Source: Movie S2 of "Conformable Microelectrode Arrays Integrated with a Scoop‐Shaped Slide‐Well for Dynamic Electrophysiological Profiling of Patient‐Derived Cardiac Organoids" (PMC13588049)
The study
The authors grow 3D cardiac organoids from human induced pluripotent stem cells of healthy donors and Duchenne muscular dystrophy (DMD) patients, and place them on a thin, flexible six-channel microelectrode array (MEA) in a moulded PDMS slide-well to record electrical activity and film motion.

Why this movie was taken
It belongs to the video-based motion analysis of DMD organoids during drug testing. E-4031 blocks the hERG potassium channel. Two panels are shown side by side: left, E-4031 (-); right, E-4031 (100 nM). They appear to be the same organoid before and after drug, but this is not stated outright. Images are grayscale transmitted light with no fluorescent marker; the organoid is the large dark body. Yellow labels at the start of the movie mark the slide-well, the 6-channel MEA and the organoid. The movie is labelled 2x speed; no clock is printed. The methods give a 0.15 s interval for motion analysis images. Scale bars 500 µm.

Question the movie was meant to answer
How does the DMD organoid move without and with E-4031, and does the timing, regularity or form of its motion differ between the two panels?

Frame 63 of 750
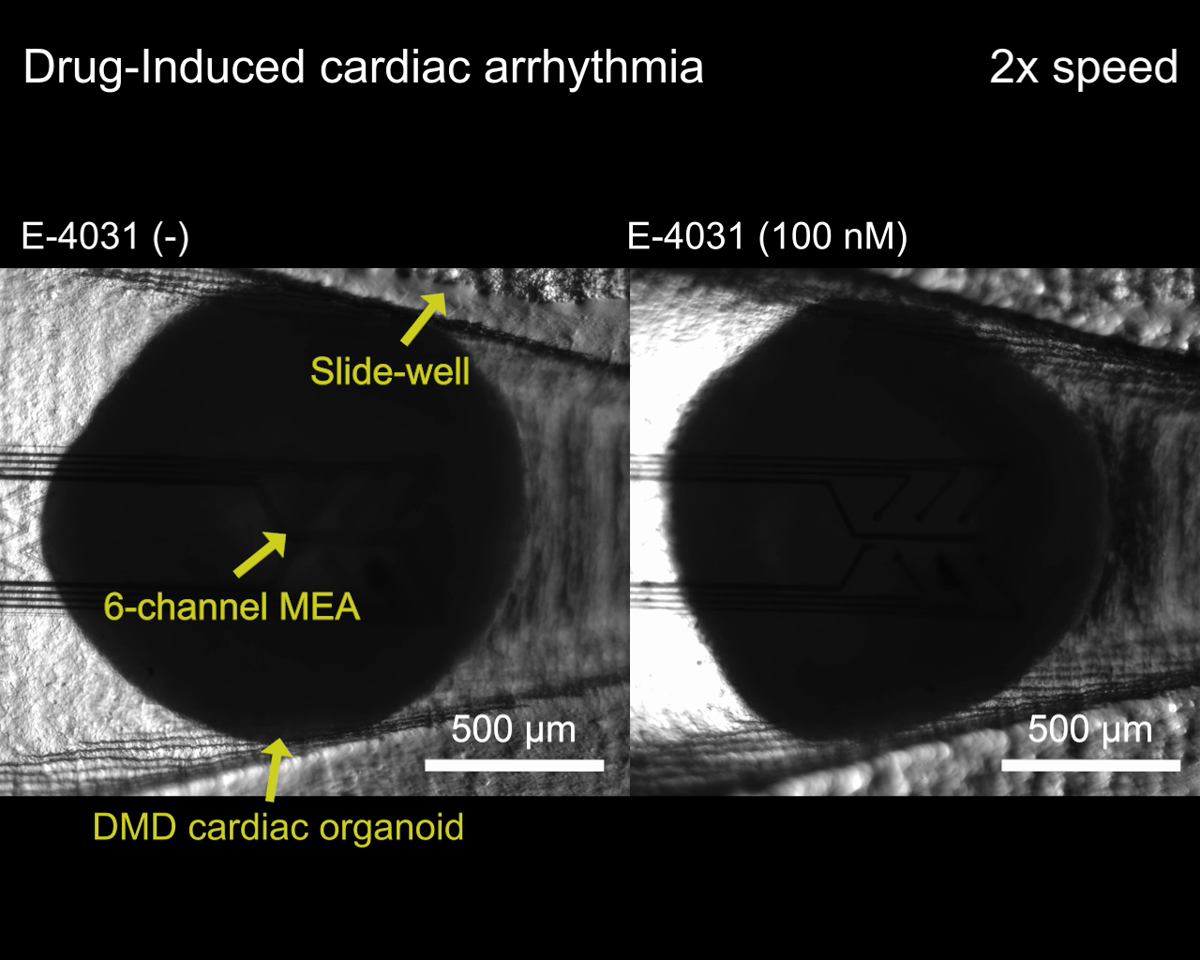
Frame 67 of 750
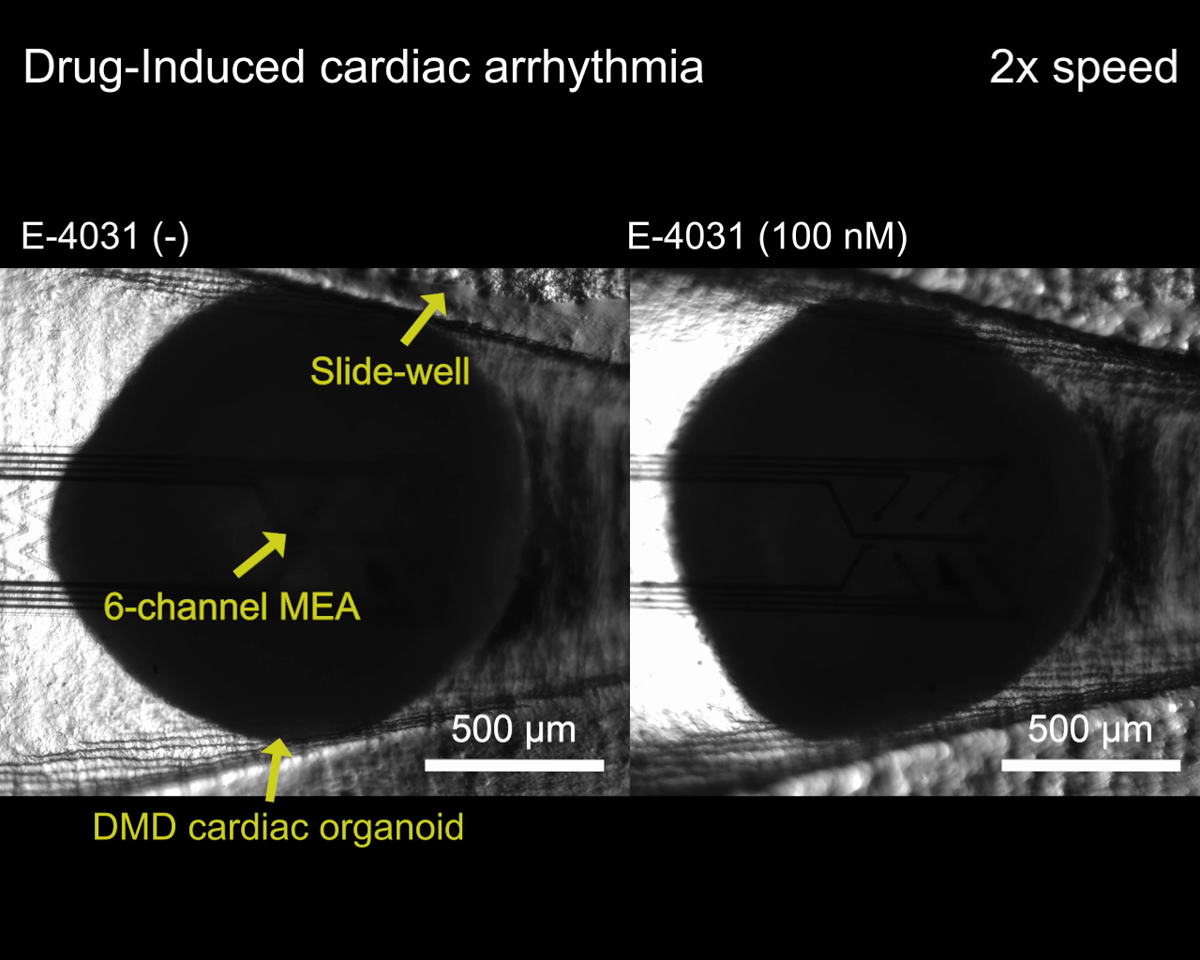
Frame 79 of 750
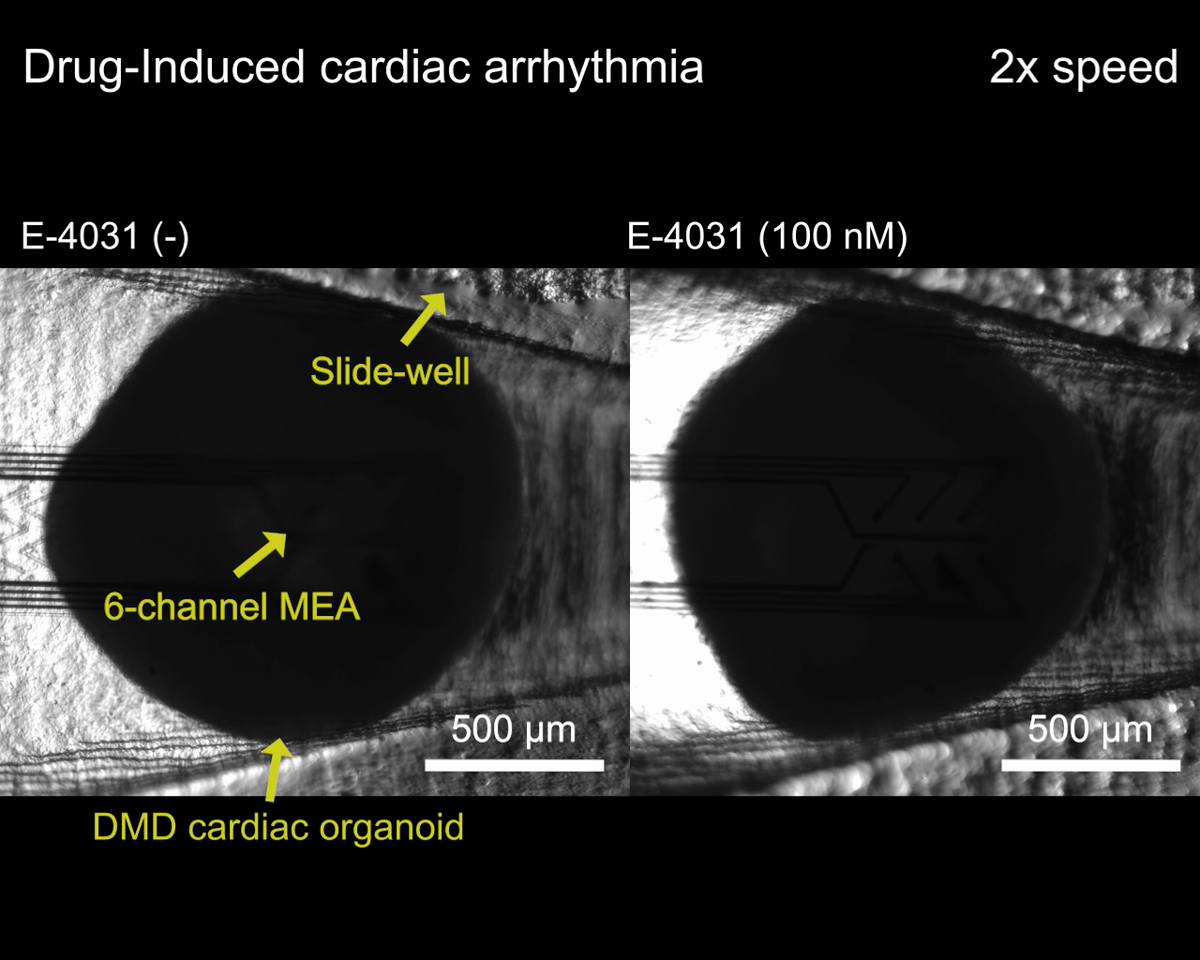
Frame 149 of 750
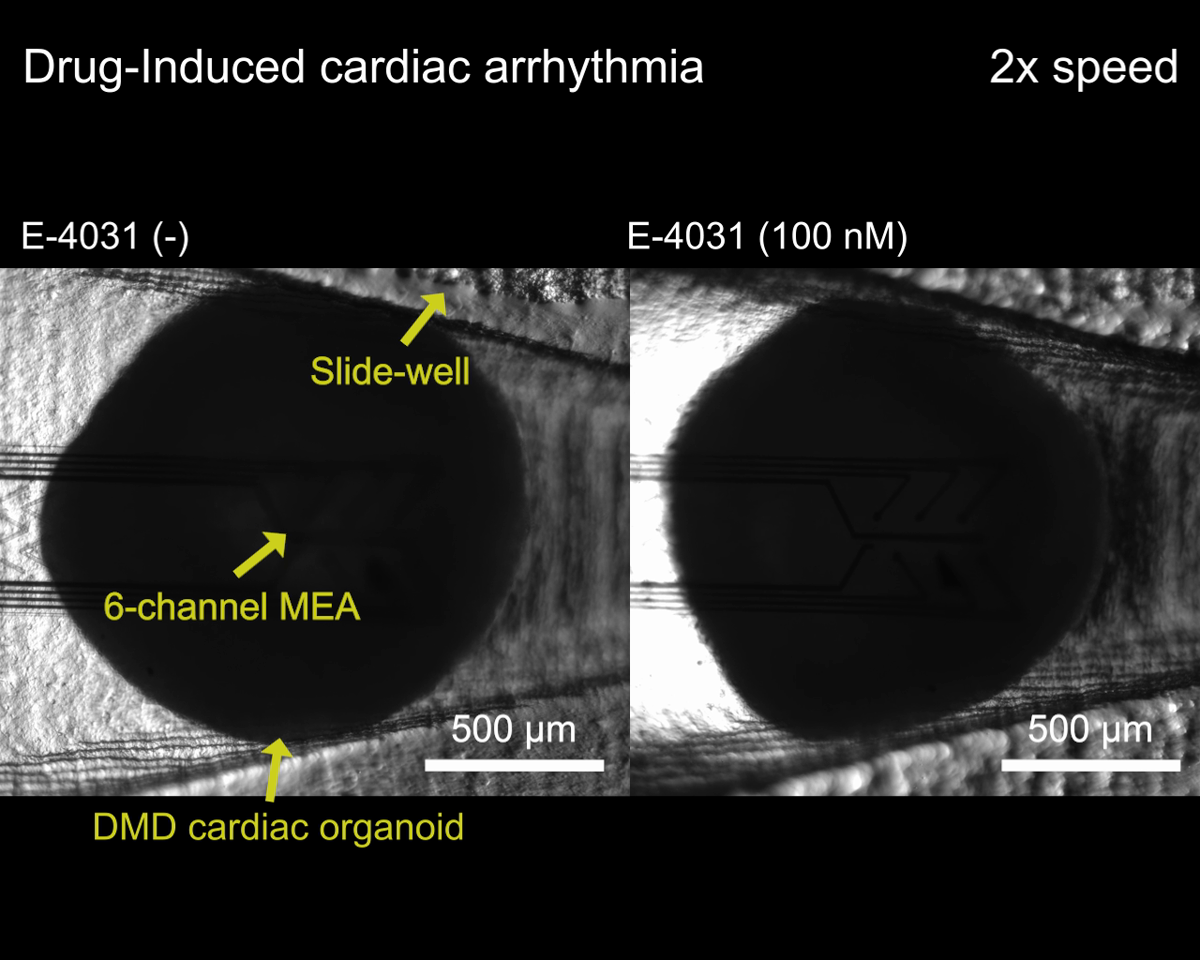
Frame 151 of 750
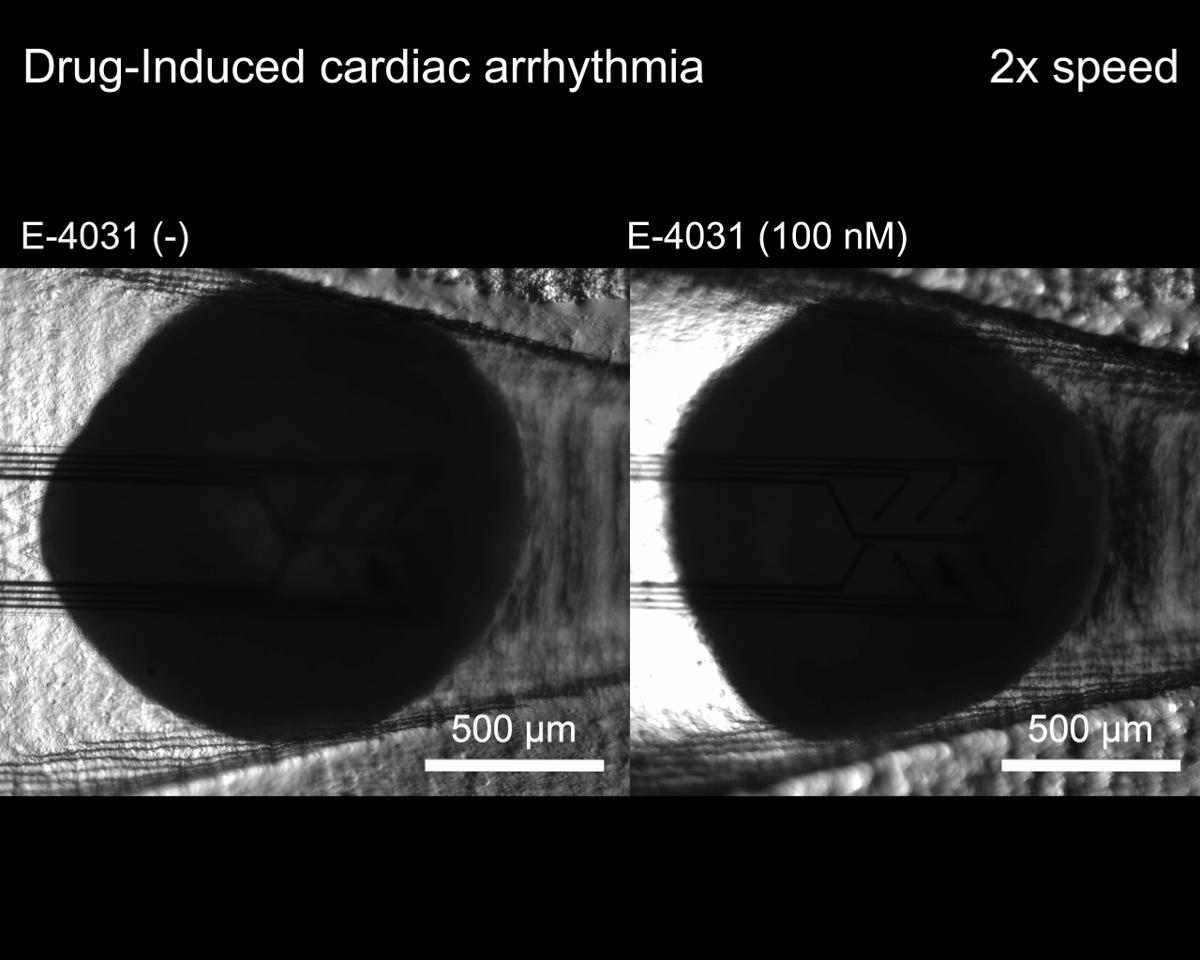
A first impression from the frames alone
The cycle looks too slow for simple re-entry around a 1.3 mm tissue, so repeated firing from a focus or triggered beats is more likely. Seen: cycles last about 32.6 frames, and the tissue releases almost fully before each new beat. The file's frame rate is not given. If it plays at 30 frames/s at the stated 2x speed, a cycle lasts about 2.2 s. If each frame is one 0.15 s image, it lasts about 4.9 s. Inference: one lap of the perimeter (about 4 mm) in that time would need conduction of about 1 to 2 mm/s. Established: cardiomyocyte sheets and organoids normally conduct far faster, at centimetres per second. A continuously circulating wave would also tend to keep some tissue active, whereas here the margin and film relax between beats. This weakens the re-entry option left open in the notes.

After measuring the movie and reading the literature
Drugged heart organoid beats too slowly for circling wave
In one film, a muscular-dystrophy heart organoid given a potassium-channel blocker beats about six times more often than in the drug-free panel, and its visible edge moves nearly together in each of 21 measured cycles, so a wave circling the rim once per beat is unlikely; what starts each beat cannot be seen.

What this film cannot test comes first: it has no voltage map, so neither a focus nor a triggered beat is shown. It can only ask whether the visible motion looks like a wave running round the tissue. All drug data come from one panel of one organoid.

The cycle is real. All 21 trough-to-trough intervals fall within 28-36 frames, mean 32.7, CV about 7%, and other edge and film readouts agree. One interval is lengthened by an apparent replay near frames 309-317. The drug-free panel has 4 beats 190-220 frames apart.

The clock is inferred. S1 repeats images every 14.38 frames, fitting 0.155 s images at 30 frames/s and 2x, near the stated 0.15 s. That gives about 2.2 s per drug cycle. S2 has no such repeats, so this is by analogy.

At 2.2 s, one lap of a roughly 4 mm rim needs about 1.8 mm/s. hiPSC organoids, rings and sheets conduct at 20-50 mm/s, DMD monolayers faster. Ring re-entry runs at 2-4 Hz. The speed argument therefore holds.

I added a test of the motion. One mode holds 96-97% of variance, phase scatter 9-12 degrees. Synthetic full rotation gives 52% and 39%, half rotation 79% and 17%. Of 31 usable edge rays, 26 move together and 3 are in antiphase on the right, while 2 small-amplitude rays fit neither. Against my reading, a 10% sweep or a one-quarter rotating share looks much like the data. The right side leads slightly, but it does so in 4 of 4 drug-free beats too.

The first reader's 'almost full release' is not shown. Motion nearly stalls for a quarter of each cycle, but excursion is only a fifth to a half of drug-free and no resting position is known. Mechanical quiet is not electrical silence, and the authors themselves claim electromechanical dissociation.

For the trigger, enhanced automaticity is my favoured but untested reading. E-4031 can depolarise and speed hiPSC clusters (PMC3396384). However, that rise was about 1.3x at a higher dose, and other organoids slowed. Triggered beats remain open, as the paper reports afterdepolarisation-like signals.

The paper already reports the acceleration, and its supplement proposes focal triggers maintained by re-entrant substrates. Figure 4i,j and S22 could not be opened. What remains new is modest: in this one organoid, the visible motion argues against a single rim lap per beat.

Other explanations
1. Triggered beats or early afterdepolarisations, about 25%. For: hERG block causes them and the paper reports afterdepolarisation-like deflections in DMD organoids. Against: 21 regular, single-peaked cycles, no coupled pairs or pauses; the small rebound near 313 is at an apparent replay. A regular triggered train is not excluded.
2. Hidden re-entry with block to the bulk, or a long slow fibrotic path, about 10%. For: the supplement proposes re-entrant substrates, DMD monolayers sustain rotors, and up to a quarter rotating motion would escape my test. Against: needs several-to-one block or mm/s conduction.
3. One rim lap per beat, about 8%. Against: speed and standing motion.
4. Rate difference from editing, playback or a different organoid, about 10%; this concerns the sixfold comparison, not the mode. For: one replayed stretch, unverified S2 clock, differing shape and lighting. Against: beat half-widths are similar, 12-16 against about 14 frames.

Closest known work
Nearest, PMC3396384 (opened, passages): E-4031 on hiPSC beating clusters; 13 of 21 depolarised, mean rate 66 to 83 bpm; 8 of 21 showed early afterdepolarisations. Same: blocker speeds 3D clusters. Differs: 5 uM, not DMD, voltage recorded, much smaller rise.
PMC5715012 (opened, passages): E-4031 in 3D hiPSC sheets; mapped spiral re-entry; interval about 2.4 s at 100 nM without rate change.
PMC7070090 (opened, passages): ring re-entry at 2-4 Hz and about 20 mm/s without long rests, against 0.21 Hz without re-entry; same speed-for-size logic.
PMC11838751 (opened, passages): organoid conduction; E-4031 slowed beating.
PMC9239678 (opened, passages): slowed conduction and rotors in DMD monolayers, one at 500 ms.
PMC13710728 (opened, passages): E-4031 with low K/Mg, triggered acceleration, short rotors.
PMC10143097 (opened, passages): E-4031 steadied small clusters.
Left as new: only a mechanical constraint on one DMD organoid at 100 nM, a regular, near-synchronous rhythm.

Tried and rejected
Rotating-wave search by phase map, edge rays and principal components: no sign of full or half rotation; sensitivity limit about one quarter rotation or a 10% sweep. Half-rise lags: near the 2-frame sampling step and also present without drug, so no origin claimed. Rebound near frame 313 as an aftercontraction: rejected, apparent replay. Repeated-image clock in S2: no usable repeats. Resting-position comparison: shape, focus and lighting differ.

